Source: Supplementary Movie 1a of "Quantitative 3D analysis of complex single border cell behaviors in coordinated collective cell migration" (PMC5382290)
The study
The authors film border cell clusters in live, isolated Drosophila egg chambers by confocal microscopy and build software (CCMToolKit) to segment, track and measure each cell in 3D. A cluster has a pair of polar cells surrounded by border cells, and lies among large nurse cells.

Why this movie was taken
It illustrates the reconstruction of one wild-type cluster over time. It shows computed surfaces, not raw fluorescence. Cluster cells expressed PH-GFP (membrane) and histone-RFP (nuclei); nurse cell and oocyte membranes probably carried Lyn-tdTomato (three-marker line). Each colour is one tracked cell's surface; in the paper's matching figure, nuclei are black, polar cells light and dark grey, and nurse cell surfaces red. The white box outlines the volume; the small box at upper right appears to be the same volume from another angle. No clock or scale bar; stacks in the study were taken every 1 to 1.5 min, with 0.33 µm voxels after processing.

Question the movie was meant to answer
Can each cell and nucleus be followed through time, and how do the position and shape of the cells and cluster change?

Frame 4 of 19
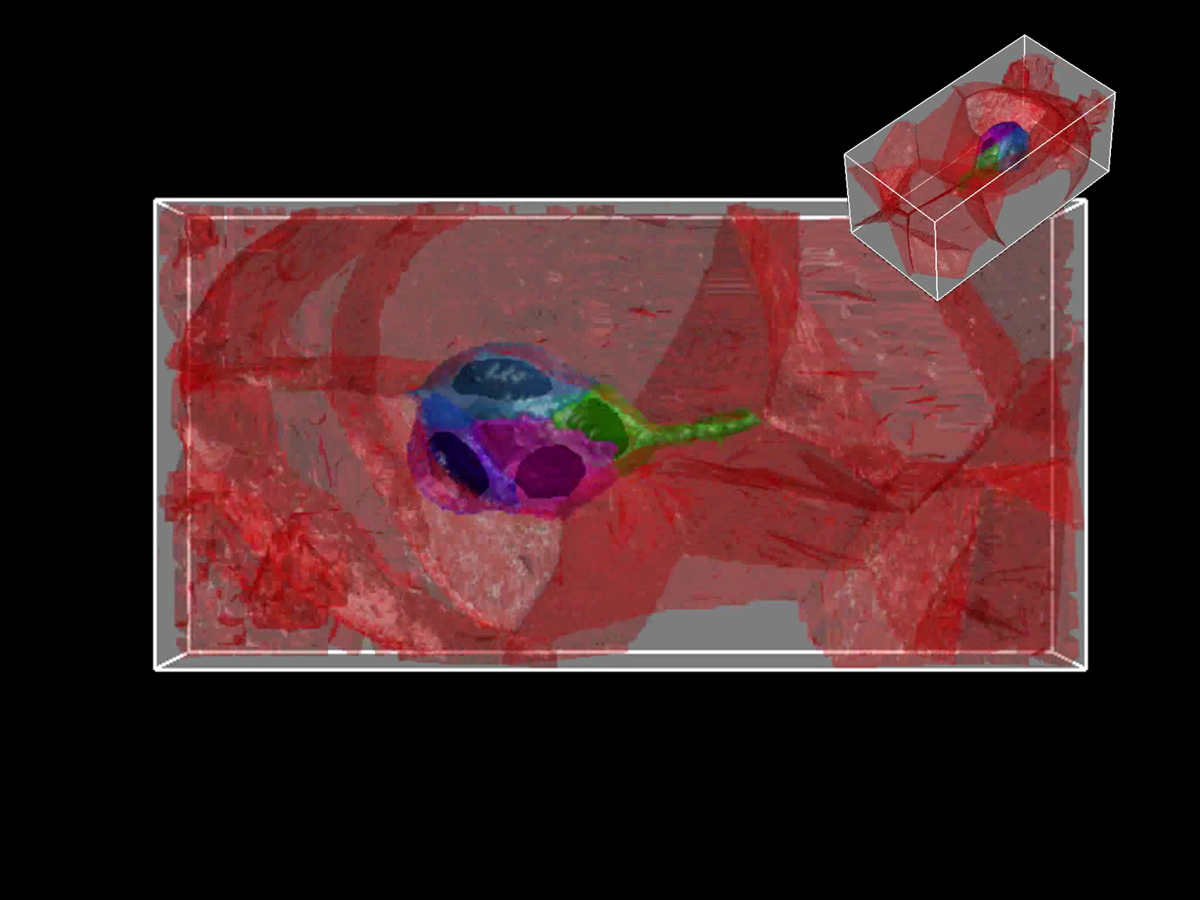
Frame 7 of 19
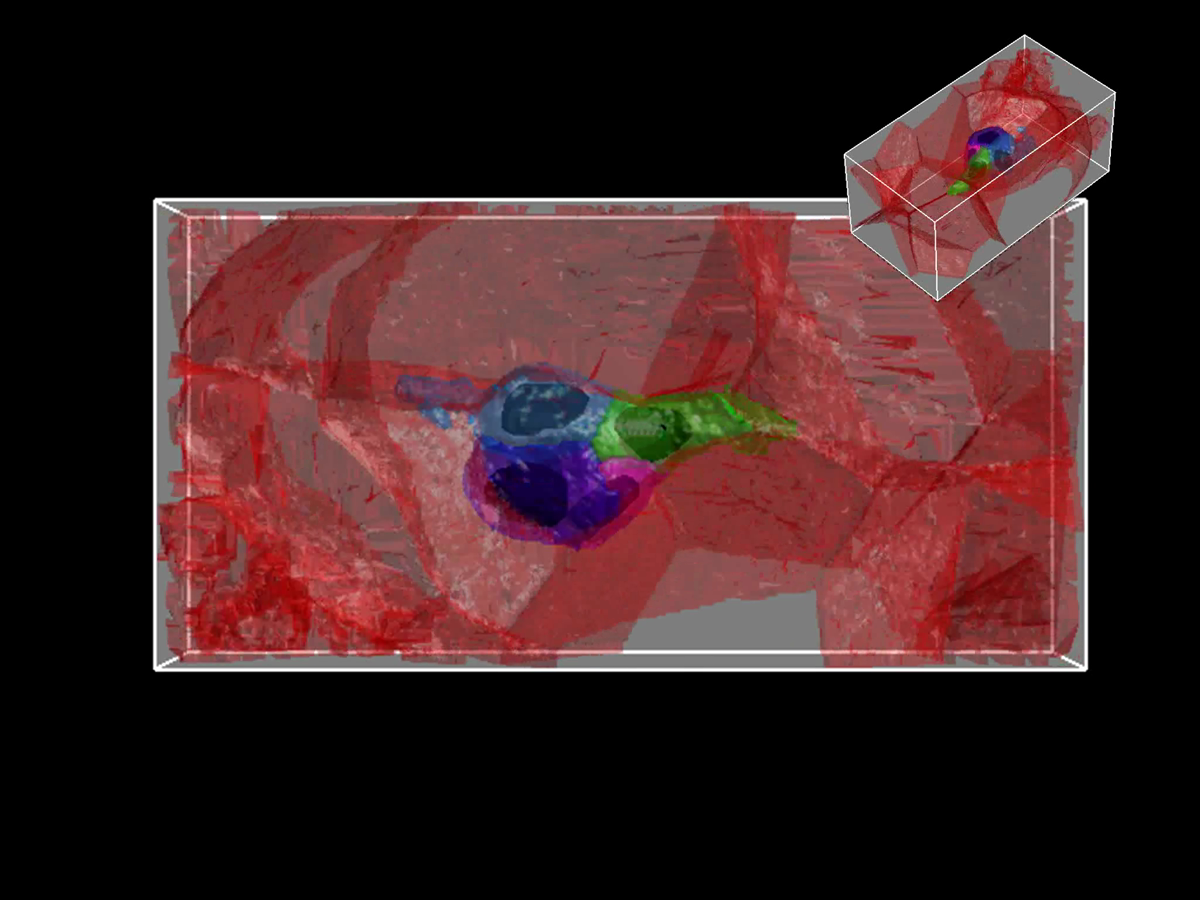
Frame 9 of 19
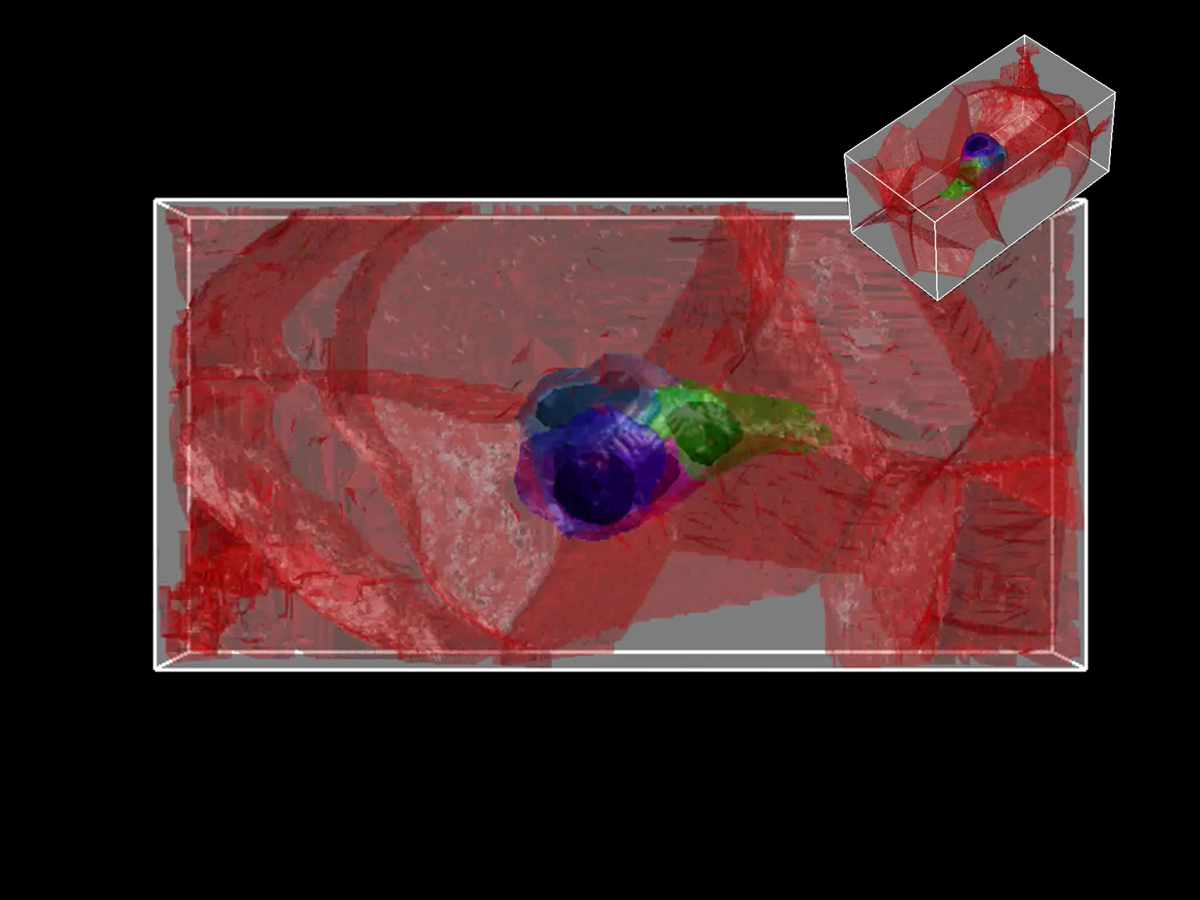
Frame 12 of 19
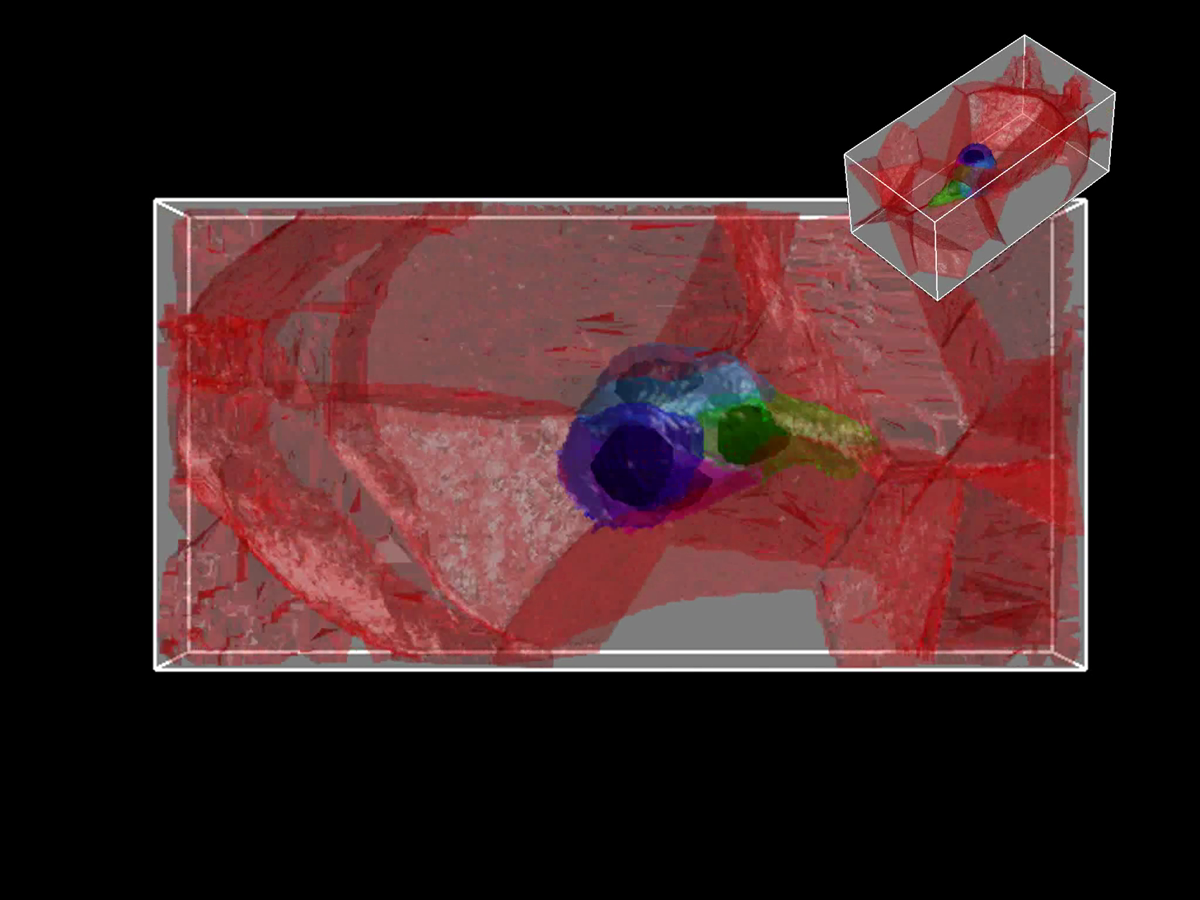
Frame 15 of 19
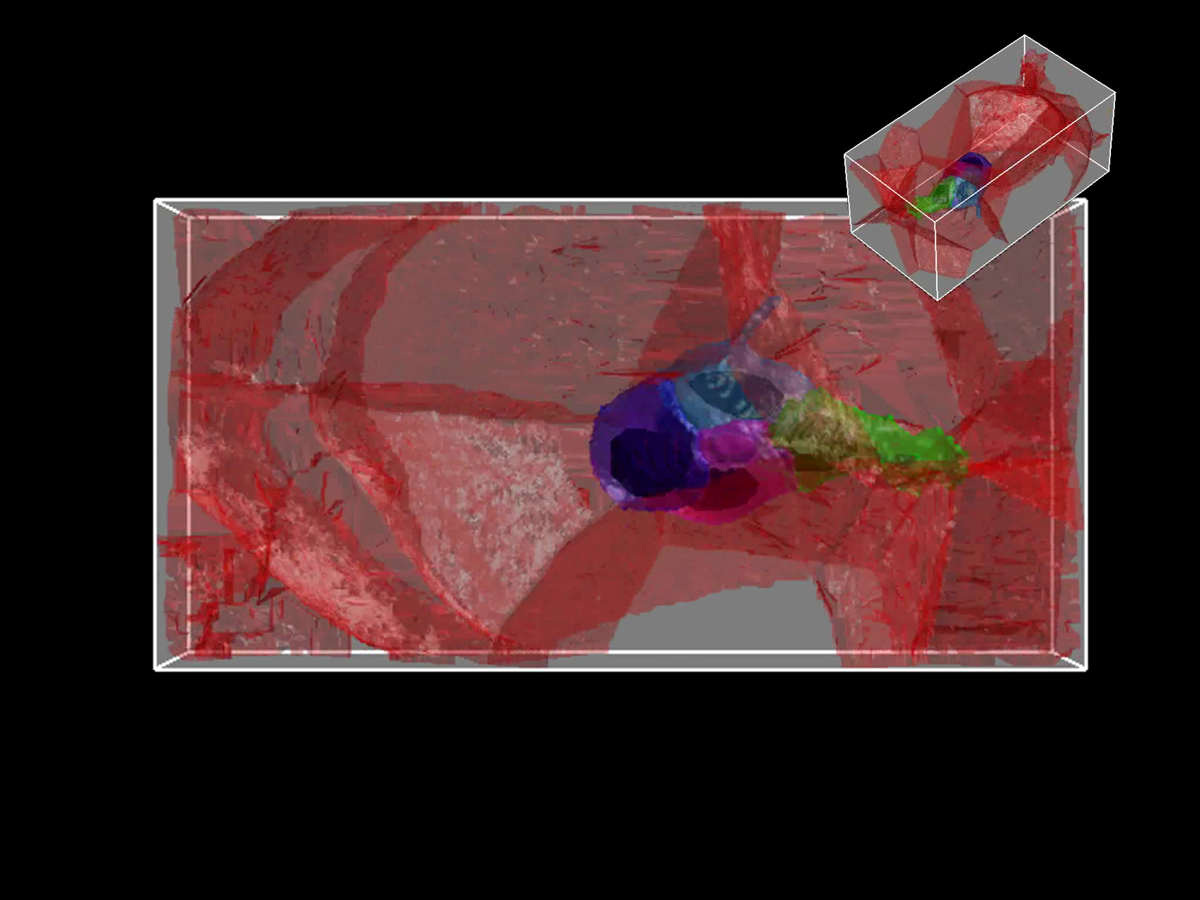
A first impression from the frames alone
Loss of an off-path process comes with or just before a forward jump of the same cell's nucleus. Seen: the rearward process of frames 6-7 is gone at 8 and the nucleus jumps at 9. The process of 10-11 is gone at 12 as the nucleus jumps. The sideward process of 14-15 is gone at 16, again with a jump. Inference: these processes may be brakes whose release frees the cell, or releasing them may redirect Rac and actin to the main path. Contraction could also cause both events. This would make a follower's side process a mechanical control on its own transport, beyond failed exploration.

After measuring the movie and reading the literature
Process loss not shown to drive nuclear jumps
In one reconstructed fly border cell cluster a follower's nucleus jumped forward in the same time step or one step after each of three process losses, but the timing rule is loose, neighbours moved too, similar jumps came without a loss in that step, and a second cluster gave no clear repeat.

The decisive tests could not be run: there is no raw membrane signal and no cutting or Rac experiment in these movies. What could be tested is timing, and it came out inconclusive.

Border cells travel as a small cluster between large nurse cells. The first reader noticed that a light-blue follower lost an off-path process three times around a forward jump of its nucleus, and proposed that such processes act as brakes.

The processes are there in the rendered surfaces and each is gone in the frame stated. Tracking in Movie 1b, which shows the nuclei alone, confirms jumps of 48.9, 39.5 and 52.3 px against a mean step of 20.4; the inset agrees. Within a window of the same or next step, 3 of 3 losses have a jump, with 1.5 expected, and 4 of the 5 largest steps fall in such windows (p=0.022, or 0.057-0.083 at other thresholds). That is the best case for the finding.

Against it, nothing is significant at a fixed lag. The first loss precedes its jump while the other two coincide with theirs. The neighbours advance at the same steps, and after subtracting them the largest jumps are 12>13, one step after a loss, and 17>18, linked to none. At 8>9 the nuclear outline partly lengthens. The dark-blue cell moved backward as its horns vanished, then made its largest step one frame later together with the cluster.

Movie 3 gave an independent test, a trailing cell with four losses. Its nucleus moved 8.5 px at loss against 8.2 overall, and 1 of 4 losses had a jump in the window. Neighbour-subtracted, it was 3 of 4, which leans towards the claim without being significant. Over three cells in two clusters the pooled count is 5 of 8 raw and 6 of 8 subtracted, with about 3.7-3.8 expected.

The most likely account is chance overlap of brief processes with bursty motion, helped by shared movement. An ordinary cycle, in which a cell draws in its rear as it advances, comes next; the paper's own Fig. 6a sketches it. Segmentation errors may contribute.

The paper plots bursts of single-cell speed and averages of retraction and nuclear speed, but no figure viewed aligns the two. Misshapen work describes front extension and rear retraction at cluster level. 

Seen: timing in surfaces from 8 losses. Untested: brakes, tension, actin, Rac. A small effect remains possible.

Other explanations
1) Ordinary move cycle, about 22%: cell contraction or advance draws in the rear and moves the nucleus together. For: Fig. 6a's cartoon defines rear retraction alongside a displaced nucleus; neighbour-subtracted 0/+1 counts 6 of 8. Against: -2.0 px at the 7>8 loss and -21 px at the dark-blue loss. 
2) Segmentation artefact as main cause, about 12%: fragmented process in frame 7, single-frame processes at Movie 3 frames 29 and 39, lengthened or merged nuclei (1b frames 9, 16, 17), errors admitted by the authors. Against: both views of 1b show the jumps. Raw membrane signal is needed and is not in these movies. 
3) Mechanical brake or Rac redirection, about 6%: for, the Movie 3 trailing nucleus stalls while its process is out, then moves +22.7 and +19.7 px after frame 33. Against: the rest of the cluster slows too, relative p=0.23; in Movie 1a the follower is not slower than neighbours while its process is held (+7.5 px against +3.0).

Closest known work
PMC5382290 (opened, source): bursts of individual speed, retraction and nuclear speed both measured, never aligned in time in what I read. 
PMC6718686 (opened in part, nearest other paper): border cell clusters extend at the front and retract at the back in coordination, and Misshapen controls contractility and protrusion length; cluster outlines, not a follower's nucleus. 
Left as new: only the per-cell timing of process loss against nuclear steps, which is not established here. 
Abstracts only: PMC9556596 (two Rac1 pools in border cells), PMC7265309 (dendritic cells retract competing protrusions), PMC6863396 (rear retraction and membrane tension in 3D). None of these abstracts reports this timing.

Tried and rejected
Stage drift as the cause. Pure nuclear mis-segmentation (partly true at frame 9). Fixed-lag coupling at 0 or +1: not significant in either movie. Cell-specific stall while a process is held. My first draft used dark blue as a plain counter-case and 12>13 as unlinked to any loss; both fit a +1 lag, so I withdrew that. Not run: full 3D positions, blind scoring of processes, raw membrane signal (not available), laser cutting or Rac photoactivation.

